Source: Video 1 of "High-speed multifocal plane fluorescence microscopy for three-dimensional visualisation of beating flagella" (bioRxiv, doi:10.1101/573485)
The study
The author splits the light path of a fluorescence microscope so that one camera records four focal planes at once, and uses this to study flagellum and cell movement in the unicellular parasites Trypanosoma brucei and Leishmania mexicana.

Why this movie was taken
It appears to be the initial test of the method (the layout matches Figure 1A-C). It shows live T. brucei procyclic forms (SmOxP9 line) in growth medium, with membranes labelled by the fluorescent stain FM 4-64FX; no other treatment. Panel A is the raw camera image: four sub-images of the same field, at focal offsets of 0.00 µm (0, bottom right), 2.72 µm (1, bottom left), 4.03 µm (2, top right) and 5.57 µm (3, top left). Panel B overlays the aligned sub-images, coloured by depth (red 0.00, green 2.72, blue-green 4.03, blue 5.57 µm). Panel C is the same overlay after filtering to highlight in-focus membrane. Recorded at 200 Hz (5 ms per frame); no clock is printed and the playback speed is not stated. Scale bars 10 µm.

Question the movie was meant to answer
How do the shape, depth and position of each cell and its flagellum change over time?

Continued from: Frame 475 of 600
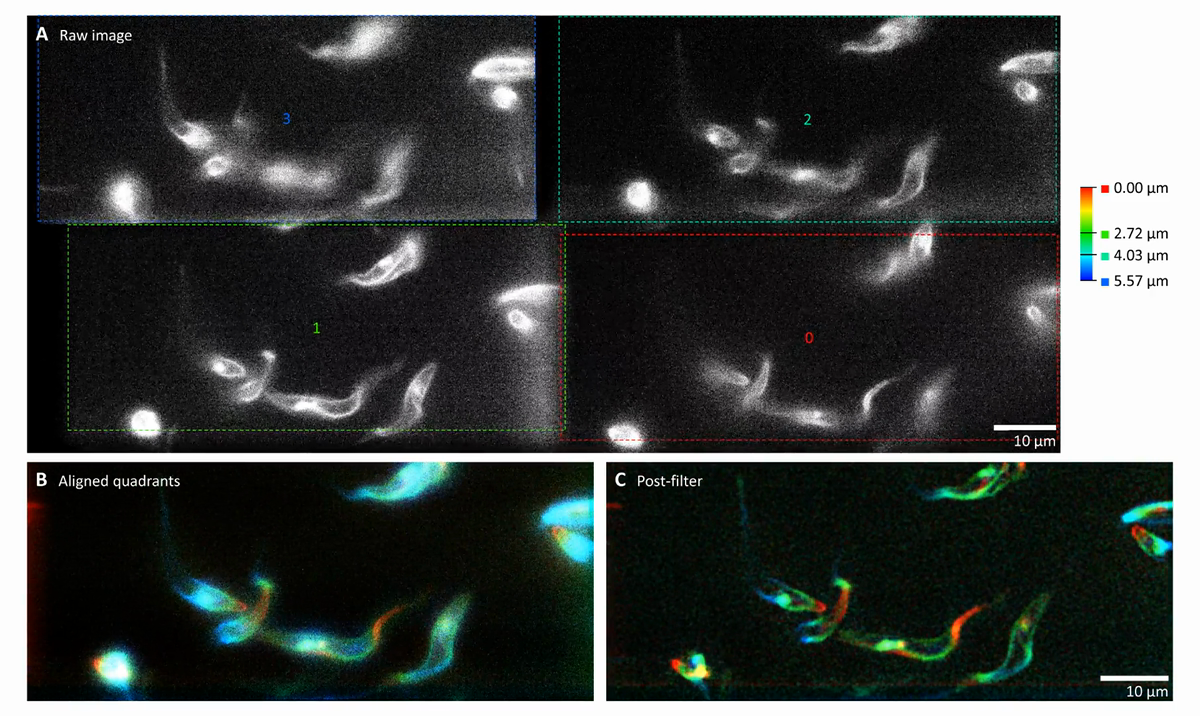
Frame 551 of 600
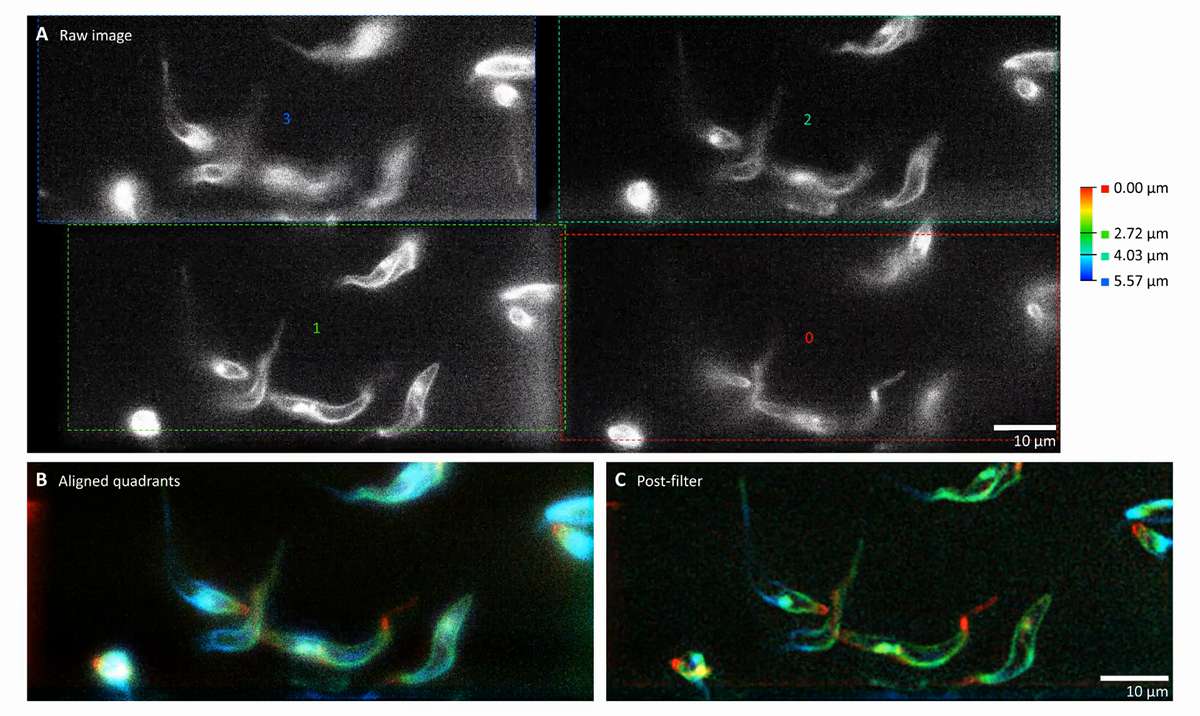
The flagella of the central cell and the long cell's neighbour keep beating over these 380 ms, while the long cell stays straight and almost motionless, its anterior still at 4.03–5.57 µm. The neighbour is unfolding in depth: its posterior end, compact and probably seen partly end-on before, now shows a longer outline at 5.57 µm. Its anterior body swings between 0.00 and 2.72 µm within each beat, passing through hooked, extended and sharply kinked forms and ending extended through 2.72–4.03 µm. Its bends still run to the tip, alternating between larger and smaller ones. Rolling plus bending of the attached body probably explains the unfolding better than simple tipping.

The central cell's broad body stays at 2.72 µm while its anterior switches between S-shaped and upright forms. It ends with a bright spot and a thin tip both at 0.00 µm, suggesting that the flagellum turns steeply through depth before flattening out. Its beat is regular but has slowed to one every 165 ms (6.1 Hz), and its bends still travel base-to-tip.

The levelled cell beyond keeps its body at 2.72 µm while its flagellar tip goes on flicking down to 0.00 µm.

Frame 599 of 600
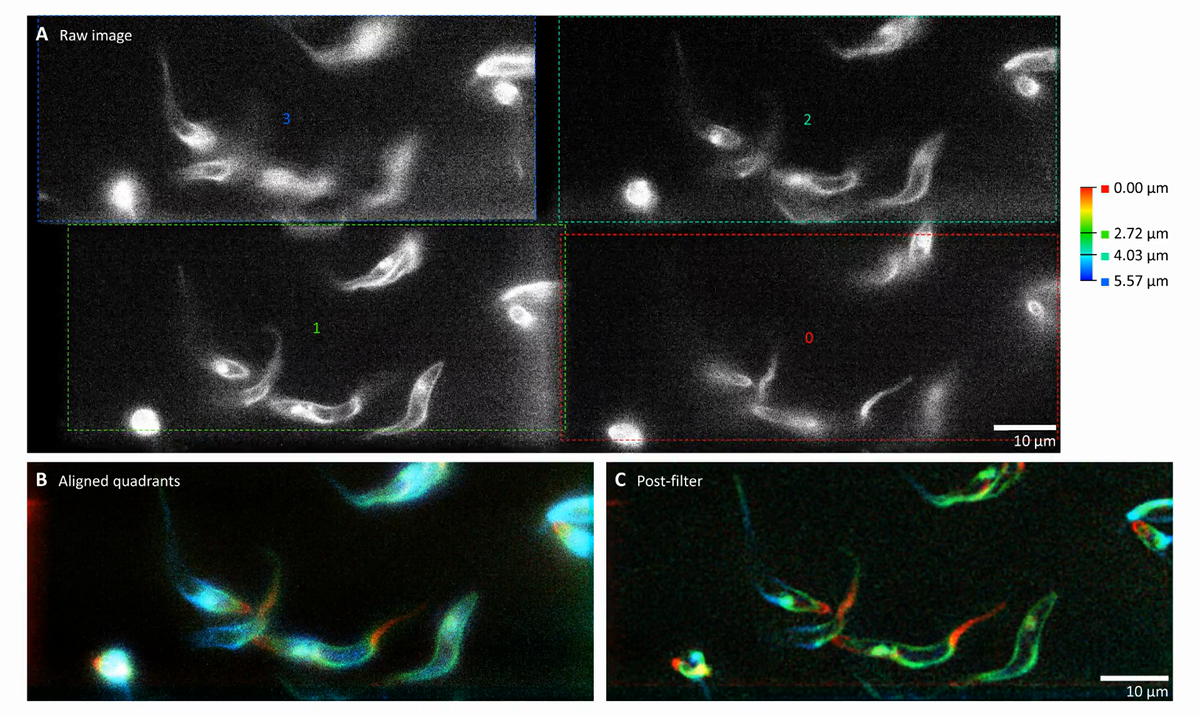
The central cell shows its repeating beat most clearly here. Its anterior end, seen as a steep bend with a thin tip, curves upward through 2.72 µm, lies out as a long thin extension at 0.00 µm, and draws back to the steep bend. The same order returns 165 ms later, so the beat is about 6 Hz, while the broad body stays at 2.72 µm. The bend forms at the front of the body and moves outward along the flagellum to the tip: a slow base-to-tip beat confined mostly to the anterior part.

The long cell's neighbour kinks into a tight S, then opens into a smooth arc, returning its anterior body to 0.00 µm; its full cycle now takes about 300 ms. The long cell remains straight and nearly still, and the body of the cell beyond the central one changes little.

Over these 3 s, beating has mainly reoriented cells rather than propelled them. What travel there is, some 3–6 µm, is largely posterior-first in the long cell and the cell beyond the central one, and partly so in the central cell, as expected if base-to-tip waves push cells backward. Surface contact may have held some in place, but no attachment is visible.

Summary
Each trypanosome is driven by one flagellum attached along its body. In known biology, dynein in the axoneme bends it and the microtubule corset resists, so each beat deforms the cell in three dimensions. FM 4-64FX outlines this bending.

In the three cells that can be followed best, bends form in the anterior body and run outward to the tip. This base-to-tip beat is the reverse of the usual swimming beat. The central cell slows from about 8 to 6 Hz over 3 s. The long cell beats at about 5 Hz at first, then irregularly, and is almost still after about 2.3 s. Its neighbour makes a bend about every 125–150 ms, with larger and smaller ones often alternating.

The long cell's mid-anterior reaches 5.57 µm by about 0.8 s while its posterior end stays near 0.00 µm. The neighbour starts with its posterior end at 0.00 µm and anterior at 5.57 µm, passes horizontal by about 1.6 s, and is reversed by 2.4 s. The central cell's body turns by about 60°. The cell beyond it levels to 2.72 µm.

The beating mainly reorients the cells. The bodies shift only some 3–6 µm in 3 s, largely posterior-first. In bloodstream forms, base-to-tip beats drive tumbling and backward movement (PMC3499580), so beat direction probably explains the poor progress; physical contact may add to it.

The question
The movie answers it well for several cells. Shape and depth change together: the central cell's anterior reaches 5.57 µm at frame 247 but lies at 0.00 µm at frames 475 and 599, and the neighbour's tilt reverses between frames 1 and 475. Other cells stay sharp in their own planes, so these are cell movements rather than focus drift; the sideways shifts also differ between cells. At 5 ms per frame, beat rate and wave direction can both be read.

Not everything is resolved. Segments leave the sampled volume (the neighbour's flagellum near frame 23, perhaps the long cell's late on), and the 0.00–2.72 µm gap is wide. Rolling remains inferred.

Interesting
1. Several cells beat base-to-tip for many cycles and creep backward. In bloodstream forms such beating was sustained only under mechanical resistance (PMC3499580), so confinement or contact may favour it here; dye or illumination could too. By frame 475 the long cell, its neighbour and the central cell overlap or nearly touch. I am confident of the direction, less of the cause. Comparing thick and thin chambers, dye-free and at lower light, would separate these.

2. The central cell's anterior bends sharply while its broader body changes shape far less (frames 475–599). A companion movie from this study labels this cell "partial flagellum beating". The wider corset may be stiffer, or waves may start only in the distal part. I am fairly confident of the contrast, though out-of-plane bending could hide body flexing. Tracing curvature along the cell, in normal and corset-defective cells, would test it.

3. The beat weakens during the recording: the central cell slows by about a quarter and the long cell nearly stops. Phototoxicity, falling energy supply or spontaneous switching could each cause this. The slowing is clear in the central cell; the long cell's stop could partly be loss from view. Recording with delayed or dimmer illumination would tell.

